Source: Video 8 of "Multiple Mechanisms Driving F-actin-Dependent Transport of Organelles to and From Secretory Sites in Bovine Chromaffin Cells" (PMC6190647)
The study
The authors film cultured primary chromaffin cells from bovine adrenal glands by confocal microscopy, depolarise them with high potassium (59 mM KCl) to trigger secretion, and examine the actin cytoskeleton and organelles near the cell edge.

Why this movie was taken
It is a two-colour close-up used to look at F-actin and individual secretory vesicles together. The living cell expresses EGFP-LifeAct (green, labels F-actin) and RFP-NPY (red, labels dense-core chromaffin vesicles). It shows one cortical section in the equatorial plane, at 30°C, as a single merged panel. The file opens with a title card. The letter "S" in the frame marks the time of KCl stimulation. In the paper's general protocol, recordings last 60 s with stimulation from 10 to 50 s; the related figure shows images 4 s apart. The playback speed and exact frame interval of this file are not stated, and no clock or scale bar is described for it.

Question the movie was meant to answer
What happens to F-actin and to nearby vesicles, in position and intensity, before and during stimulation?

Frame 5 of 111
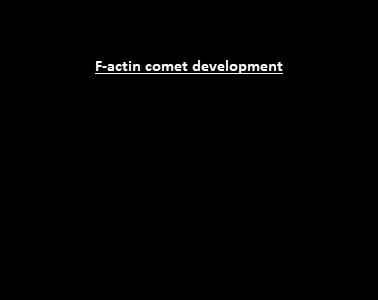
Chromaffin cells of the adrenal medulla store catecholamines and peptides such as NPY in dense-core vesicles and release them when depolarised. Under the plasma membrane lies a cortical F-actin mesh, which is known from other work both to restrain vesicles and to help carry and hold them near release sites. High potassium depolarises the membrane and opens voltage-gated calcium channels. The calcium that enters triggers vesicle fusion, and it also remodels the cortex, through filament severing, myosin II activity and new polymerisation.

In this cell LifeAct reports where actin is filamentous, and RFP-NPY marks the vesicle cargo. An equatorial section cuts the cortex edge-on, so vesicle movement toward or away from the membrane can be followed. A vesicle that loses its NPY signal could have fused, but it could also have left the thin optical plane.

No cell is visible yet, so its resting state cannot be judged. The title card names "F-actin comet development", which is the authors' interpretation. In other systems, such as Listeria and some endosomes, a comet is a tail of branched actin growing against a surface and pushing it. The test here is whether F-actin builds up beside a vesicle, whether the two move together, and whether this begins before or after KCl.

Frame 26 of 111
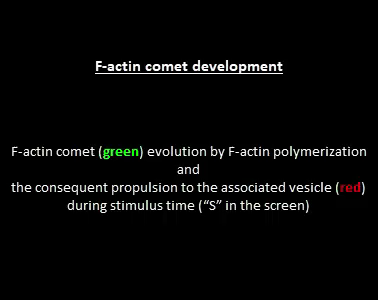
The cell is still not in view, so neither the resting cortex nor any response to KCl can be judged yet. The title card now spells out the authors' claim: during stimulation F-actin polymerises into a comet, and this growth propels the vesicle associated with it.

That claim makes predictions that differ from its alternatives. If polymerisation pushes, LifeAct signal should gather on the trailing side of an NPY vesicle, lengthen as the vesicle advances, and lie opposite to its direction of travel. If myosin II contracts the cortex, or myosin V carries the vesicle along existing filaments, the vesicle could move with no new F-actin behind it. If the whole cortex shifts, neighbouring vesicles should move together. LifeAct reports how much filament is present, not where monomers are being added, so a brightening tail could also come from existing filaments being gathered together.

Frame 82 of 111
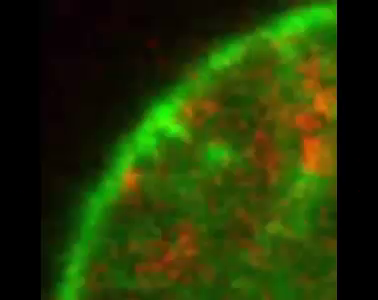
The chromaffin cell comes into view with its cortex intact: LifeAct shows a continuous F-actin band under the plasma membrane, and no "S" is displayed, so this is probably the resting state before KCl. The band is uneven. Its densest patch sends short F-actin projections into the cytoplasm, and a separate F-actin clump lies a little deeper. Such inward extensions are known from other work to form tracks and cages that hold vesicles near release sites.

RFP-NPY marks cargo in two places. Most lies deeper, in clusters that probably contain several vesicles each, while one compact spot sits against the inner face of the cortex, probably a vesicle or small group tethered or docked there. Its overlap with LifeAct could reflect attachment, or only blur between close neighbours.

F-actin accumulations therefore seem to exist without stimulation. Whether one grows into a comet, and moves a vesicle, cannot be told from this first view.

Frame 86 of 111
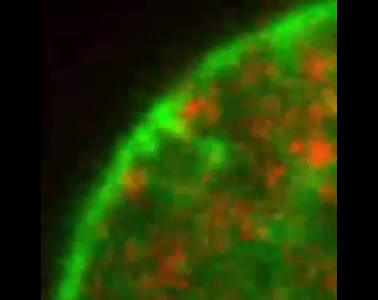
The chromaffin cell is still without an "S", so this is probably resting behaviour. It combines a stable cortex with restless vesicles. The F-actin band, its densest patch and the deeper F-actin clump all keep their places. The clump changes outline slightly but grows no tail, so filament turnover there is probably roughly balanced.

NPY vesicles behave differently by depth. The brightest part of the signal against the inner face of the cortex slides a short way along the band in one image, is back in the next, and becomes more diffuse. It stays against the band throughout, which fits loose tethering, or two neighbouring vesicles that brighten in turn. Deeper NPY clusters rearrange between successive images without a shared direction, which argues against the whole cell shifting. They probably jostle within the cytoplasm or pass in and out of the thin section, and cannot be followed one by one.

Beside the dense F-actin patch, NPY signal becomes brighter and more compact. A vesicle may be arriving or coming into focus there, but no growing actin tail accompanies it. This vesicle and the nearby clump give a baseline for judging the comet claim.

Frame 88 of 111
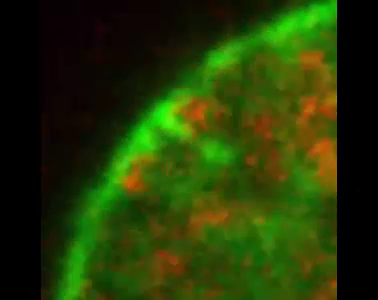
The chromaffin cell, still with no "S" shown, remodels its deeper F-actin while the cortex stays in place, so actin turnover near vesicles probably precedes stimulation. In a single image step, the F-actin clump changes from rounded to elongated, and the projection from the dense cortical patch reaches slightly further toward it. Local polymerisation could do this, as could existing filaments being realigned or tilting into the section. No NPY vesicle sits at the clump's end and moves with it, so this is not yet a comet.

Deeper than the clump, a diffuse streak of NPY lies beside a faint LifeAct haze that now stands about a quarter above the nearby cytoplasm. F-actin is therefore beginning to gather, or to enter the section, close to vesicle cargo at rest.

The NPY vesicle or small group beside the dense patch stays there, with F-actin curving partly around it, which fits a holding cage better than a push from behind. The spot against the cortex brightens again and spreads along the membrane without leaving it, so its earlier blurring was not cargo loss by fusion.

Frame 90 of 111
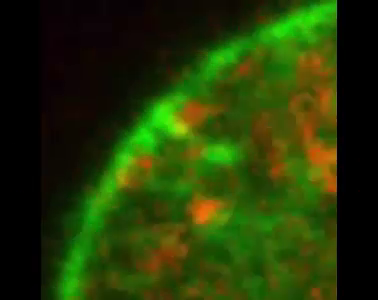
The chromaffin cell, still with no "S", gathers F-actin and NPY cargo together at one place below the older clump. An NPY vesicle, or tight group, brightens sharply there, probably by gathering or entering the section, since cargo synthesis would be far too slow. On its deeper side the LifeAct haze strengthens to about half again the level of nearby cytoplasm. Filament assembly or recruitment beside this cargo is thus under way before stimulation is shown, although the haze is broad and not yet a tail, and a slight focus shift could reveal both signals at once.

The deeper F-actin clump becomes brighter and more compact but neither lengthens clearly nor travels, which weakens the idea that its earlier elongation was the start of a tail. A faint NPY signal lies at its cortex-facing end, a weak candidate for a vesicle paired with actin.

NPY also overlaps the tip of the dense patch's projection, while the main vesicle signal beside it dims without moving away. Against the cortex, the NPY spot separates into a part overlapping F-actin and a part slightly deeper, which suggests at least two vesicles.

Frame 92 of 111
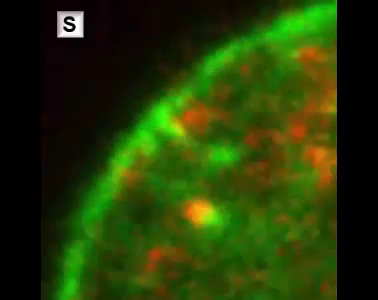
With "S" now displayed, the chromaffin cell is being depolarised, and F-actin condenses into a compact cap on the deeper side of the bright NPY vesicle or tight group. The LifeAct haze already present there before KCl becomes much brighter and partly overlaps the cargo, which lies about a third of its own diameter nearer the cortex. The geometry fits actin pushing from behind. In bovine chromaffin cells, calcium at levels that trigger exocytosis also induces new filaments (PMC4047038), so KCl could speed this build-up. It did not clearly start it: LifeAct rose here by a similar amount in the image step before "S". Filament gathering or a change of focus could look the same.

The older F-actin clump dims slightly, and the faint NPY signal at its end nearly fades, so that pair is now a weaker comet candidate. The cortical F-actin band, including its dense patch, stays within its resting variation, so depolarisation causes no wholesale disassembly. The deeper of the two NPY spots near the cortex largely disappears, leaving a dim one at the membrane; fusion, movement or leaving the section could explain this.

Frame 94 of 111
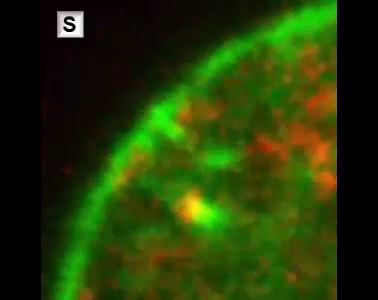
The F-actin attached to the NPY vesicle, or tight group, now grows into a short tail while its cargo advances, the best match so far to comet-like propulsion during KCl. LifeAct brightens and extends on the deeper side, and the NPY signal moves slightly toward the cortex, opposite the tail. Greater LifeAct overlap suggests that filaments also wrap part of the vesicle. Calcium-triggered branched assembly could drive this, but filament gathering or tilting into the section remains possible. The step is small, and the older F-actin clump also shifts toward the cortex and flattens without a vesicle, so part of the motion may be shared cytoplasmic flow. The dense cortical patch stays put, arguing against whole-cell drift.

The cortical band remains continuous. NPY spreads along its inner face, so vesicles there were not simply lost earlier. Beside the dense patch, NPY breaks up and dims and its overlap with the projection fades; fusion, movement or leaving the section could explain this.

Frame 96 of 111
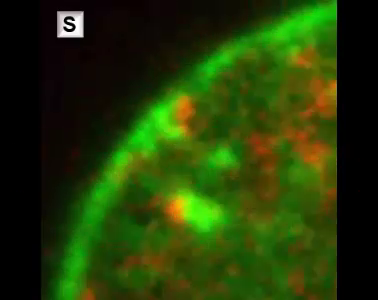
The F-actin tail grows into a thick, bright comet behind its NPY vesicle, or tight group, during KCl, and the vesicle advances again toward the cortex. The tail's rear end barely moves while its front follows the cargo. That is what assembly at the vesicle surface would produce, with older filaments left in place as a footing to push against. Cargo and actin also separate, with NPY at the leading tip and less LifeAct overlap, so F-actin now looks more like a pushing tail than a wrapping. LifeAct cannot show where monomers are added, so filament gathering remains possible.

The older F-actin clump becomes compact again without moving toward the cortex, which weakens the earlier suggestion of shared cytoplasmic flow. Beside the dense cortical patch, NPY regains a compact, bright form cupped by F-actin, so its earlier dimming was probably not fusion. NPY farther along the cortical band fades, for unclear reasons, while the band stays continuous.

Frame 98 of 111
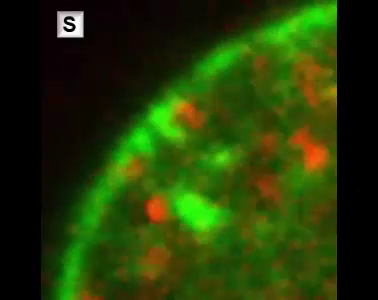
The NPY vesicle, or tight group, now separates from the dense part of its F-actin comet and makes its largest step yet toward the cortex, about three quarters of its own diameter. The bright tail stays almost in place, while the cargo becomes compact and loses its LifeAct overlap. LifeAct does not stop at the dense tail: it falls off gradually, and its dim outer edge still meets the back of the vesicle. The cargo has therefore left the dense network but not clearly all F-actin. Pushing by a sparse, newly built front remains possible, as do recoil of a compressed network, a myosin pull or free diffusion. The bright NPY signal shows that the vesicle has not emptied its cargo.

The cortical F-actin band stays as bright and continuous as it was at rest, within its usual flicker, so this step comes without detectable opening of the cortical barrier. A compact NPY spot appears at its inner face. The NPY cargo cupped by the dense patch shifts slightly inward, and the older F-actin clump shrinks and dims without ever propelling a vesicle.

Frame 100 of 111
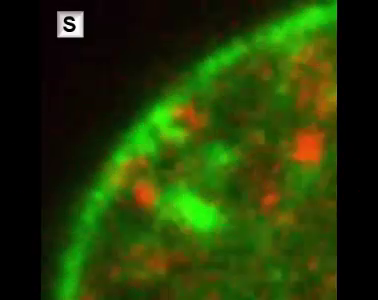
The NPY vesicle, or tight group, takes another step as large as the last and turns more directly toward the nearest cortex, still bright and therefore not emptied by fusion. The dense comet stays in place and narrows slightly, so that network is not itself travelling with the cargo. A dimmer LifeAct front does follow. It extends from the comet by about three quarters of the vesicle's step and ends close to the vesicle's trailing edge. Assembly of sparser filaments near the cargo could therefore still push it; equally, the filaments could form along the route after it passes. The sharp turn off the comet's axis fits a second influence, such as myosin V carrying the vesicle or myosin II pulling cortical filaments, but neither is labelled. Continued inward-to-outward travel makes purely random diffusion less attractive.

The cortical F-actin band remains continuous. Ahead of the vesicle, the membrane-associated NPY spot spreads along the band's inner face. NPY cupped by the dense patch dims and fragments in place, while the older clump becomes more diffuse.

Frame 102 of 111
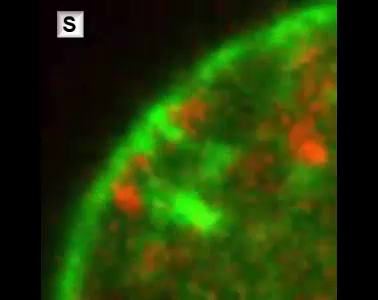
The NPY vesicle, or tight group, reaches the inner face of the cortical F-actin during KCl, completing a delivery from deeper cytoplasm. Its outer edge now meets the band and its NPY signal remains bright, so it has arrived with cargo retained; contact at this resolution does not show docking or fusion. The vesicle turns back by about as much as it turned in the previous step and again travels at an angle to the comet's long axis. A gap in LifeAct now opens behind it while the dense tail stays in place. Both weaken continued pushing by that tail and favour a pull or capture by the cortex, possibly through myosin, although neither is shown.

The dense comet narrows slightly further, and dim LifeAct strands ahead of it reach toward the cortex, perhaps filaments left along the vesicle's route or assembling there. The NPY that had spread along the band shrinks to a small spot, and the arriving cargo signal becomes larger, so part of that membrane NPY may now be merged with it in the image; fusion or loss from the section are alternatives. The dense cortical patch persists, while the older clump fades into a diffuse zone.

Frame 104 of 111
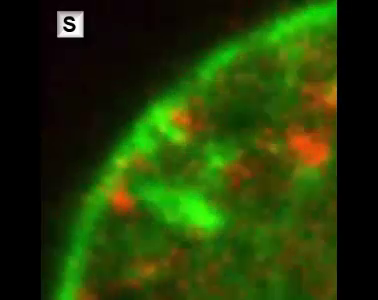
F-actin in the comet thickens and extends again toward the cortex, partly closing the gap to the vesicle, or tight group, it had been left behind by during KCl. Stronger LifeAct fills the route that held only dim strands, while the bright rear stays in place, which favours assembly or bundling of filaments along that route. This denser part arrives after the vesicle's largest steps, so it cannot have driven them, although the dimmer front that advanced with the vesicle still could have contributed. The extension could now support or confine the vesicle, although its front points slightly to one side.

The vesicle slows sharply at the cortical band, as expected if the cortex captures it. Its NPY signal returns to about the amount it carried before touching the band, so its brief enlargement was probably neighbouring membrane NPY, and no loss of its own cargo is indicated. A small NPY signal nearby now overlaps the F-actin band, and another spot stays close to the band toward the dense patch. NPY cupped by the dense patch becomes compact again, which argues against its earlier dimming being fusion.

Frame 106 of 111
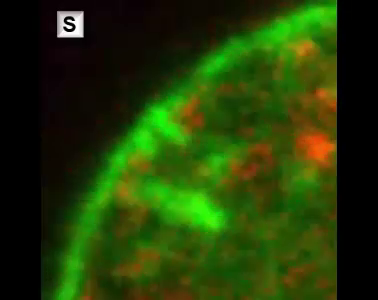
The NPY vesicle, or tight group, loses about nine tenths of its signal within one image step of settling at the cortical F-actin during KCl, making this the strongest fusion candidate so far. A dim NPY remnant stays at the band, with diffuse signal trailing slightly deeper. The brightest deep NPY cluster is unchanged and NPY elsewhere dims only modestly, so bleaching or a general loss of focus cannot account for it. Calcium-triggered release of cargo fits the place and timing, but the group could also have scattered inward or left the thin section; no membrane or fusion marker decides between these.

The comet outlasts its cargo's signal. Its rear stays bright and in place while its narrower front now borders the remnant, so it could support or confine the vesicle at the cortex, though contact does not show force.

The small NPY signal overlapping the band also disappears, leaving continuous F-actin there. NPY beside the dense patch shifts inward and loses its LifeAct overlap, so any caging there is loose. The other NPY spot close to the band keeps its place, so loss of signal is not shared by every vesicle near the cortex.

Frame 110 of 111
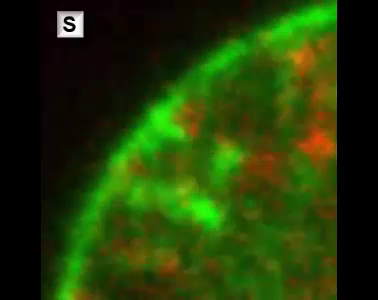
The comet now dims from its cortex-facing front while "S" is still displayed. The front first thins into a narrow strand that nearly reaches the cortex, then fades into dim patches that still run from the rear almost to the band. The rear keeps its peak brightness and position, but its densest part also shrinks. With no bright cargo at its tip, filament assembly there probably no longer keeps up with severing and depolymerisation, though tilt out of the section could contribute.

The NPY remnant at the cortical band fades over these two image steps until no distinct spot is left. In the first of them, dim NPY patches lie deeper, alongside the comet's front. They hold far too little signal to account for the whole cargo, but some of the group may have moved inward instead of fusing. Cargo that does not return still fits fusion better than a brief focus change. A deep NPY cluster stays fairly bright, which argues against bleaching as the main cause.

The older F-actin clump brightens and becomes compact again, so its earlier fading was not lasting disassembly. The cortical band remains largely continuous. Overall, dense F-actin grew with the vesicle's early steps, but its later travel was accompanied at most by a sparser front.

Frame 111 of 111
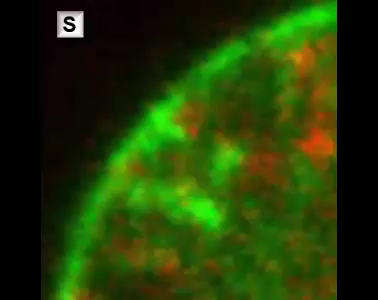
The chromaffin cell shows no change in this last frame, which repeats the previous recorded image, so it adds no evidence that the NPY loss at the cortex is permanent. Fusion remains likely but unproven.

The comet's rear is still dense, and dimmer F-actin patches still run from it almost to the cortical band. This persistence without bright cargo at the tip shows that the F-actin can outlast the vesicle's signal, probably through crosslinking or continued turnover.

The movie ends with "S" displayed, so recovery after KCl is not seen. One comet, without a marker of polymerisation or fusion, supports early propulsion but cannot establish it.

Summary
Chromaffin cells keep dense-core vesicles beneath a cortical F-actin mesh. Depolarisation admits calcium, which triggers vesicle fusion and, in bovine chromaffin cells, both new filament formation and cortical disruption (PMC4047038). The file gives no clock; each recorded image is shown for two frames, giving five images before "S" and ten after.

Before KCl (frames 82–90), the cortical F-actin band was stable while a deeper F-actin clump changed shape and NPY vesicles shifted. A LifeAct haze rose beside one NPY vesicle or tight group (88–90). With "S" displayed (92), it condensed into a cap on the cargo's deeper side, then grew into a thick tail as the cargo advanced toward the cortex (94–96). The cargo then moved ahead of the dense tail, followed by a dimmer F-actin front (98–100), and reached the cortex still bright (102). Denser F-actin filled the route afterwards (104). At the cortex, NPY fell by about nine tenths in one image step (106) and vanished by frame 110, probably by fusion, though scattering or exit from the section is possible. The tail faded from its front, its rear stayed dense to the end, and the cortical band never changed beyond its resting variation.

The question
The movie answers this partly. Position and intensity changes are clear for one vesicle or tight group. Before stimulation, F-actin already gathered beside this cargo, but no comet carried a vesicle (frames 82–90). During stimulation, LifeAct built up further behind the cargo as it moved outward (92–96), the cargo continued to the cortex (98–102), and its signal fell there (104–110).

Cause is not settled. The actin build-up began before "S", so KCl may have strengthened it but did not clearly start it. Early steps fit pushing by polymerisation, but the largest came after the cargo separated from the dense tail (98–102). LifeAct does not show where monomers add, NPY loss does not prove fusion, and there is one comet and no unstimulated control. A companion movie of a cell's polar surface also shows NPY cargo beside F-actin patches, but only during stimulation.

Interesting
First, the vesicle kept travelling after leaving its dense tail (frames 98–102), turning twice on the way. A dim F-actin front stayed close behind it until frame 100, then a gap opened. Actin may start the movement and myosin finish it. The separation from the dense tail is fairly certain, the handover a guess, because sparse filaments could still push. Faster volumetric imaging with Arp2/3 or myosin II/V inhibition would test each phase.

Second, the tail extended toward the cortex after the cargo's main movement (frame 104), and its shrinking rear outlasted the NPY signal (106–111). It could confine the vesicle or leave a track for others. I am confident of the persistence, not the function. Photoactivatable actin would separate turnover from crosslinked, stable filaments, and longer recordings would show reuse.

Third, F-actin gathered beside this cargo before KCl was shown (frames 88–90). The comet may mark a vesicle already primed for actin assembly, which calcium then boosts. Confidence is moderate for the early rise, which could partly be focus, and low for priming. Longer resting recordings with an N-WASP or Arp2/3 marker and a calcium reporter would test whether such sites form without stimulation.

